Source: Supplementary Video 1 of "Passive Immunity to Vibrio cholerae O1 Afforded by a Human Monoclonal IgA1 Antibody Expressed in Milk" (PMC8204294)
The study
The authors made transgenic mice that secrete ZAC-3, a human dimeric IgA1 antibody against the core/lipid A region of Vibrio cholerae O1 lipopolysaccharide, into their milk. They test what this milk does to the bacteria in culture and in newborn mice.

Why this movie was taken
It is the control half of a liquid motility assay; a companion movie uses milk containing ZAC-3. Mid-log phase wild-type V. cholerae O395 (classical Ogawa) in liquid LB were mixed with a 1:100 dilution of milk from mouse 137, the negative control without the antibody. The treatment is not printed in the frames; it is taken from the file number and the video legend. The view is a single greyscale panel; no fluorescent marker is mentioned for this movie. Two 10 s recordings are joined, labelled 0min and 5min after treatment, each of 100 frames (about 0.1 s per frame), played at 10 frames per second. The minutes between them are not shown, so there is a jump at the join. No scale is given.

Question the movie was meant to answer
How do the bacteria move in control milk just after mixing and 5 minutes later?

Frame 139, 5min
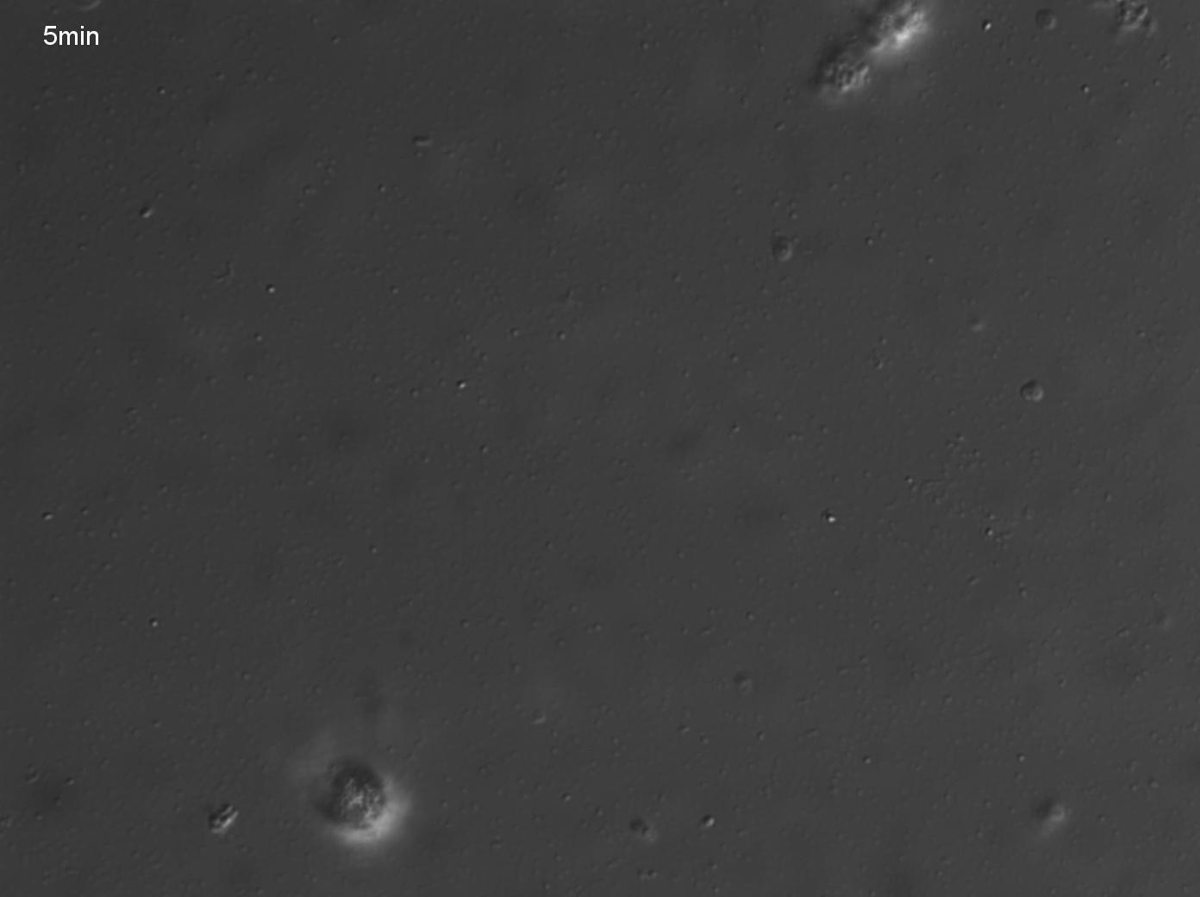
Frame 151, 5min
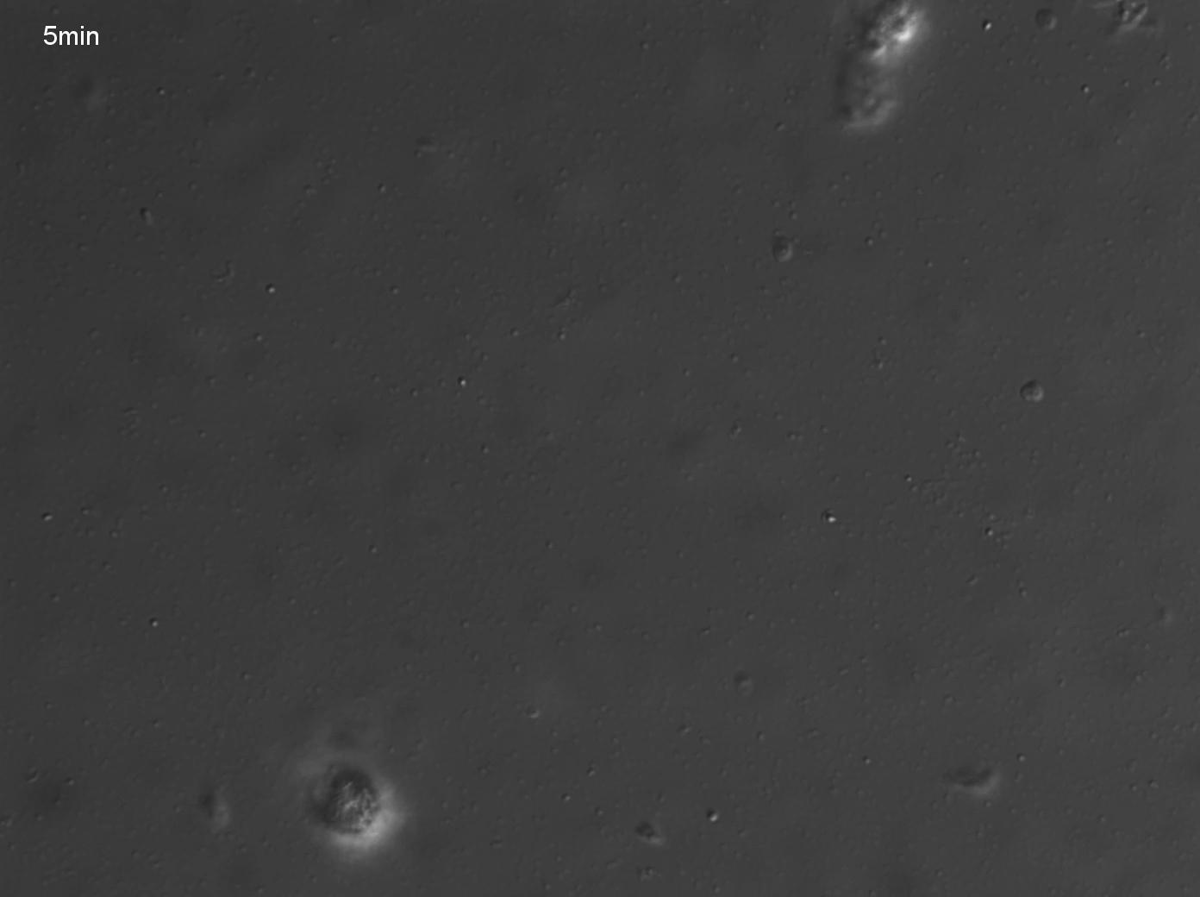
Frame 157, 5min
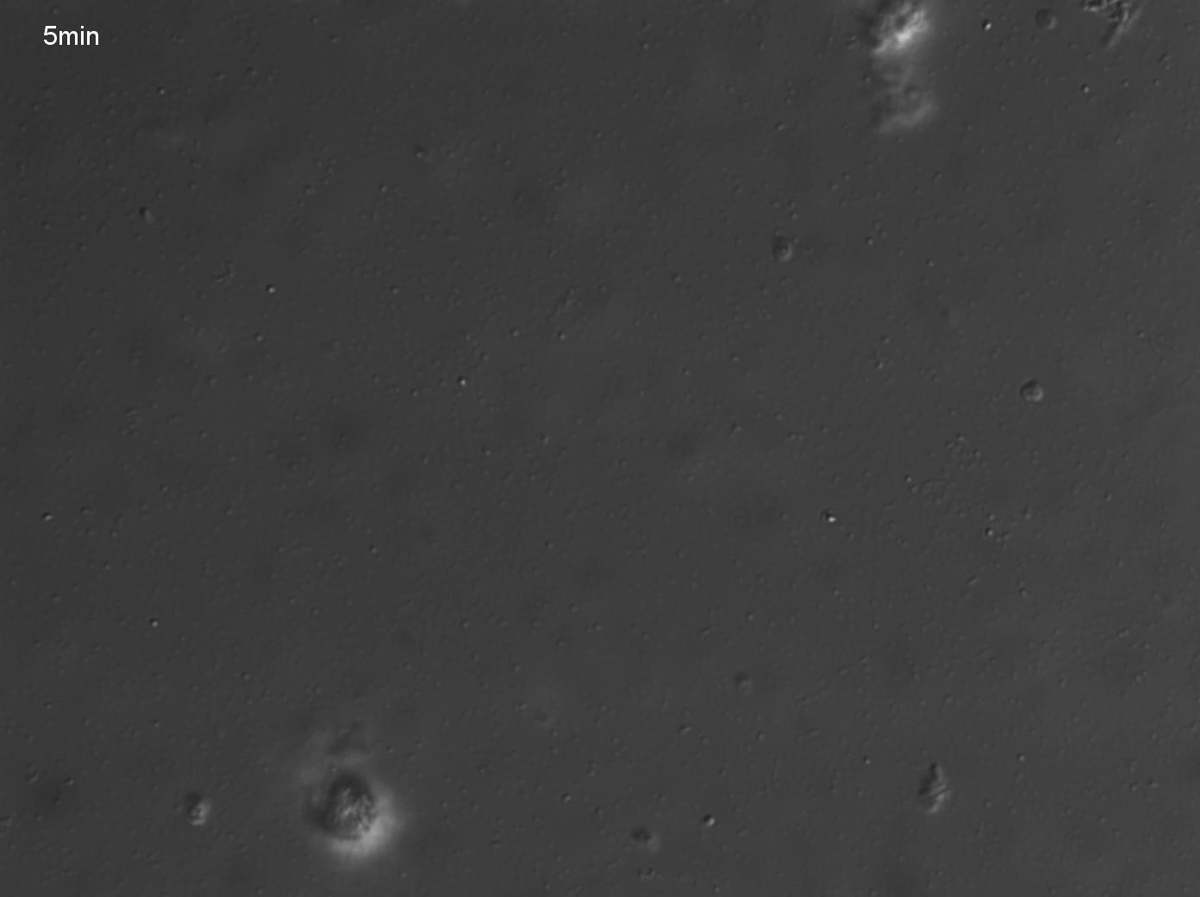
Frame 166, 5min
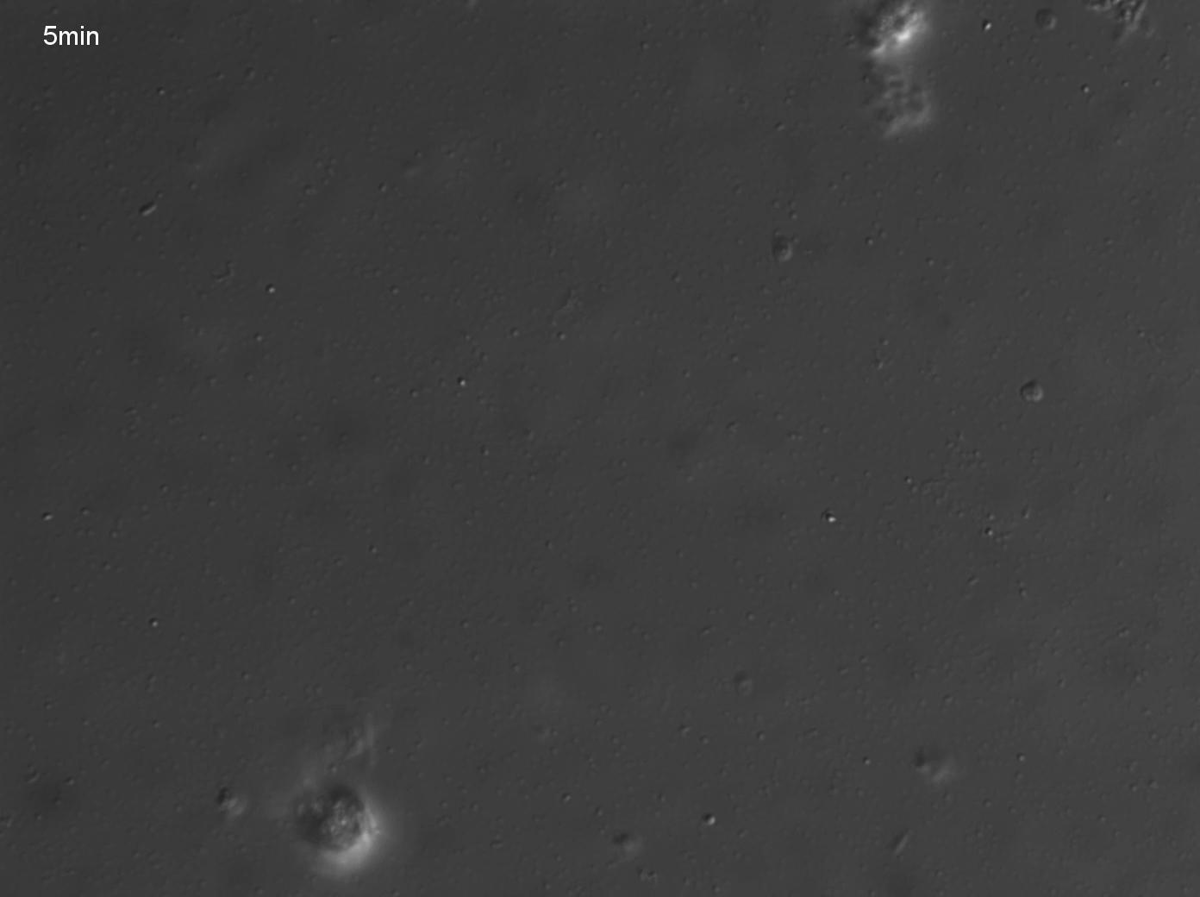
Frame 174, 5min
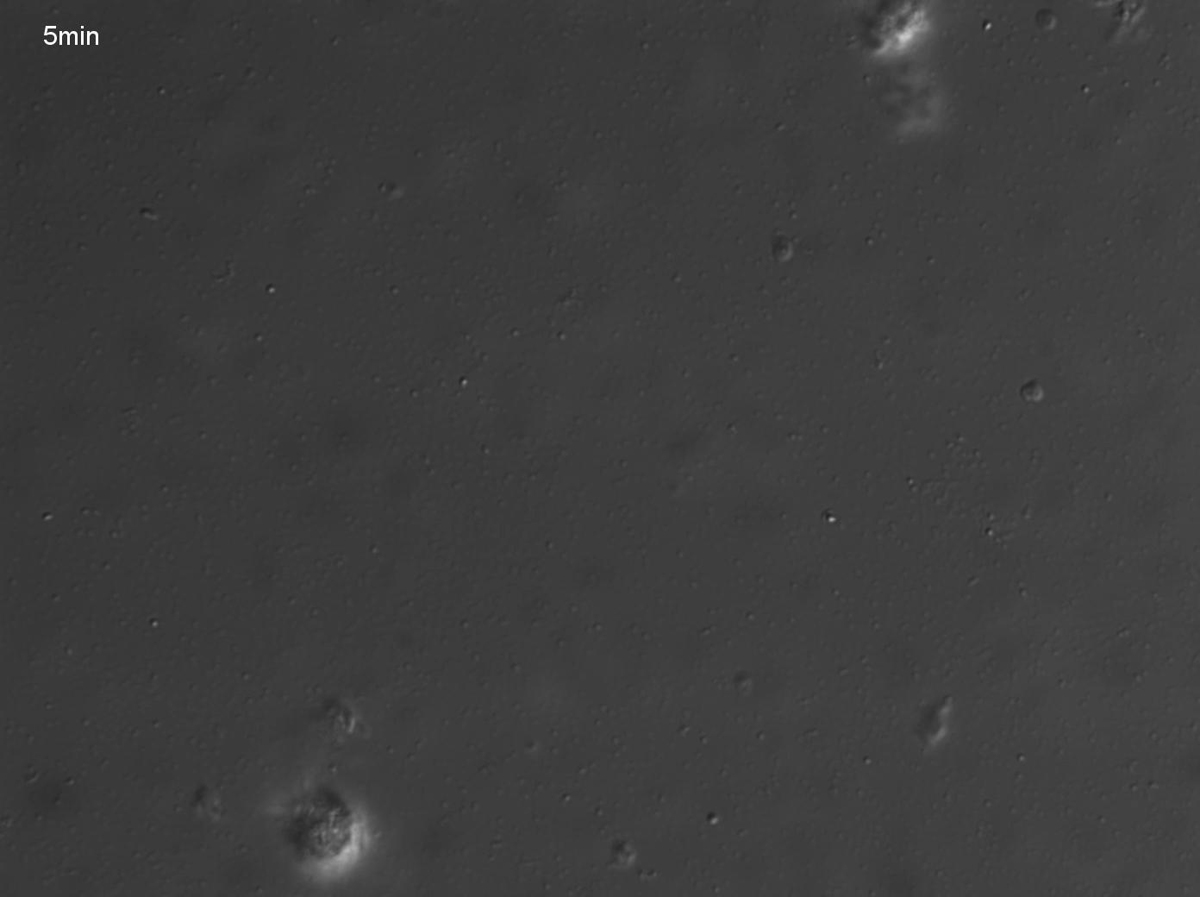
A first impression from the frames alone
A small cluster follows a looping path and flips as it goes, like a multi-flagellum swimmer. Seen: linked across the sampled frames, the cluster runs toward the lower mass, stalls, moves back and inward, crosses sideways, then returns toward the lower edge. Its last four seconds or so form a rough open loop a few rod lengths wide. It also flips between crosswise, upright and knobbly-ring poses. The individual notes read these legs as separate course changes. Established: a rigid body pushed off-axis by constant forces traces circles or helices, while steady drift gives a line and Brownian motion gives no lasting turn. Inference: several bound vibrios may keep their flagella turning, making the clump an accidental chiral swimmer. If so, clumping and motor arrest are separable, and a clump could still disperse slowly. A local eddy is the main alternative.

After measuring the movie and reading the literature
A small bacterial clump swims along curving path
In a cholera-bacteria culture mixed with nominally antibody-free milk, one small clump moves along a curving, partly looping path while tumbling, probably driven by its own cells, as other groups of joined swimming cells are known to do.

The decisive tests, tracers at the same depth and cells with disabled motors, cannot be run on these files. What follows rests on one clump over 6.9 s.

The observation holds. The clump enters the lower edge at frame 132 and is detected in all 69 frames to 200. It runs inward, bends left, slows at 157-162, turns back inward, arcs over and returns toward the lower edge. Median speed is 6.5 px per frame. Crops show a knobbly body with partly resolved rods in crosswise, upright and ring-like poses.

Self-propulsion is the best reading, at about 0.75. Mean squared displacement rises 28-fold when the lag rises eightfold. Five tracked neighbours move at 1.0-2.2 px per frame rms against 6.2-6.7 for the clump, without significant correlation. They lie at least 147 px away at unknown depth, so a small eddy is not excluded. A free swimmer passes at 164-165, around the redirection. It cannot explain the earlier 25 frames of travel, but it may have influenced the turn. Of four small clumps followed at 5 min, one clearly travels, one probably does, and two mostly drift or rock.

The claim of a chiral swimmer is not established. Turning is anticlockwise in 12 of 16 steps (p=0.077, steps not fully independent), with a reverse turn at the stall, and a clump that mostly drifts scored 91% by the same measure. Pose is not tied to heading and no tumble period appears. Flagella, the number of active cells and the glue between them are unseen.

The paper does not report this. Figure 5 counts cells as motile or not; the legend says cells in control milk remain motile. The 5 min clip shows large clumps and few single swimmers, although agglutination is marked only for antibody milk. My swimmer detector failed its V2 control, so I do not quantify this, and a swapped clip cannot be told from debris or aggregation.

Because this is nominally the antibody-free control, the idea that antibody clumping and motor arrest are separable is not tested. The behaviour is of a known kind: E. coli microcolonies circle at an interface, and beads carrying one to three bacteria trace interrupted helices. What remains new is one example in V. cholerae. Its practical point, an inference, is that scoring by movement between frames could count a moving clump as motile.

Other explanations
1. Local eddy or flow (about 0.08). For: the sample drifts; the nearest tracked neighbour is never closer than 147 px; neighbours' depth is unknown and some may be live cells, so they are imperfect tracers; in frames 157-162 the east one moved left with the slowing clump (-3.6 against -2.8 px/frame). Against: correlations -0.24, -0.17, -0.01, 0.04 and 0.21, all below their shift-null 95% levels. 
2. Brownian motion (about 0.02). Against: my hand estimate, with an inferred 0.08 um/px, is about 14 px in 2.4 s; measured rms about 95 px. 
3. Debris pushed by outside swimmers (about 0.10). For: a swimmer passes beside it at 164-165, around the redirection, so that turn may owe something to it. Against: the clump travelled as fast in frames 133-156, before it arrived, and its pose had already changed at 163 with the swimmer still apart. 
4. Another motile object (about 0.05). 
5. Within the self-propelled reading, random reorientation without fixed chirality is the likelier form.

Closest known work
Nearest opened: PMC5822344 (passages): E. coli microcolonies at an air-liquid interface follow circular paths with no preferred sense, grow by collision with swimmers and occasionally split. Same: joined flagellated cells moving in arcs. Differs: species, rafts at an air interface, many objects. 
PMC5604384 (passages): microbeads with 1-3 attached E. coli follow helical or near-helical paths broken by sharp reorientations. Same: arcs and sharp turns. Differs: bead cargo. 
PMC7616083 (search abstract only): choanoflagellate colonies swim as stochastic helical aggregates. 
PMC6356978, PMC4995368 (search abstracts only): two-flagellum model; multi-bacteria microswimmers. 
PMC7683404 (passages): anti-OSP antibodies stop V. cholerae O395. PMC5749738 (passages): ZAC-3 IgG arrests and agglutinates O395. PMC10232770 (passages): motility speeds IgA agglutination of Salmonella. PMC6351105 (passages): antibody-free V. cholerae aggregation. None of these passages describes a swimming V. cholerae clump. 
Left as new: one example in V. cholerae, in milk-treated liquid culture.

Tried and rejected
Fixed chirality: not established (12 of 16 steps, p=0.077; measure not specific). Pose-heading coupling: weak (R=0.23). Repeating tumble period: image similarity falls from 0.81 to about 0.64 by lag 6 and stays at 0.63-0.69 to lag 30, no peak. Shared flow: no significant correlation with five neighbours. Fast-mover detector: failed in V2, where droplets drift. Automatic link of the upper-left clump: 8 frames only. Swimmer collision as the sole cause of motion: motion precedes it; as a cause of the redirection it stays open.

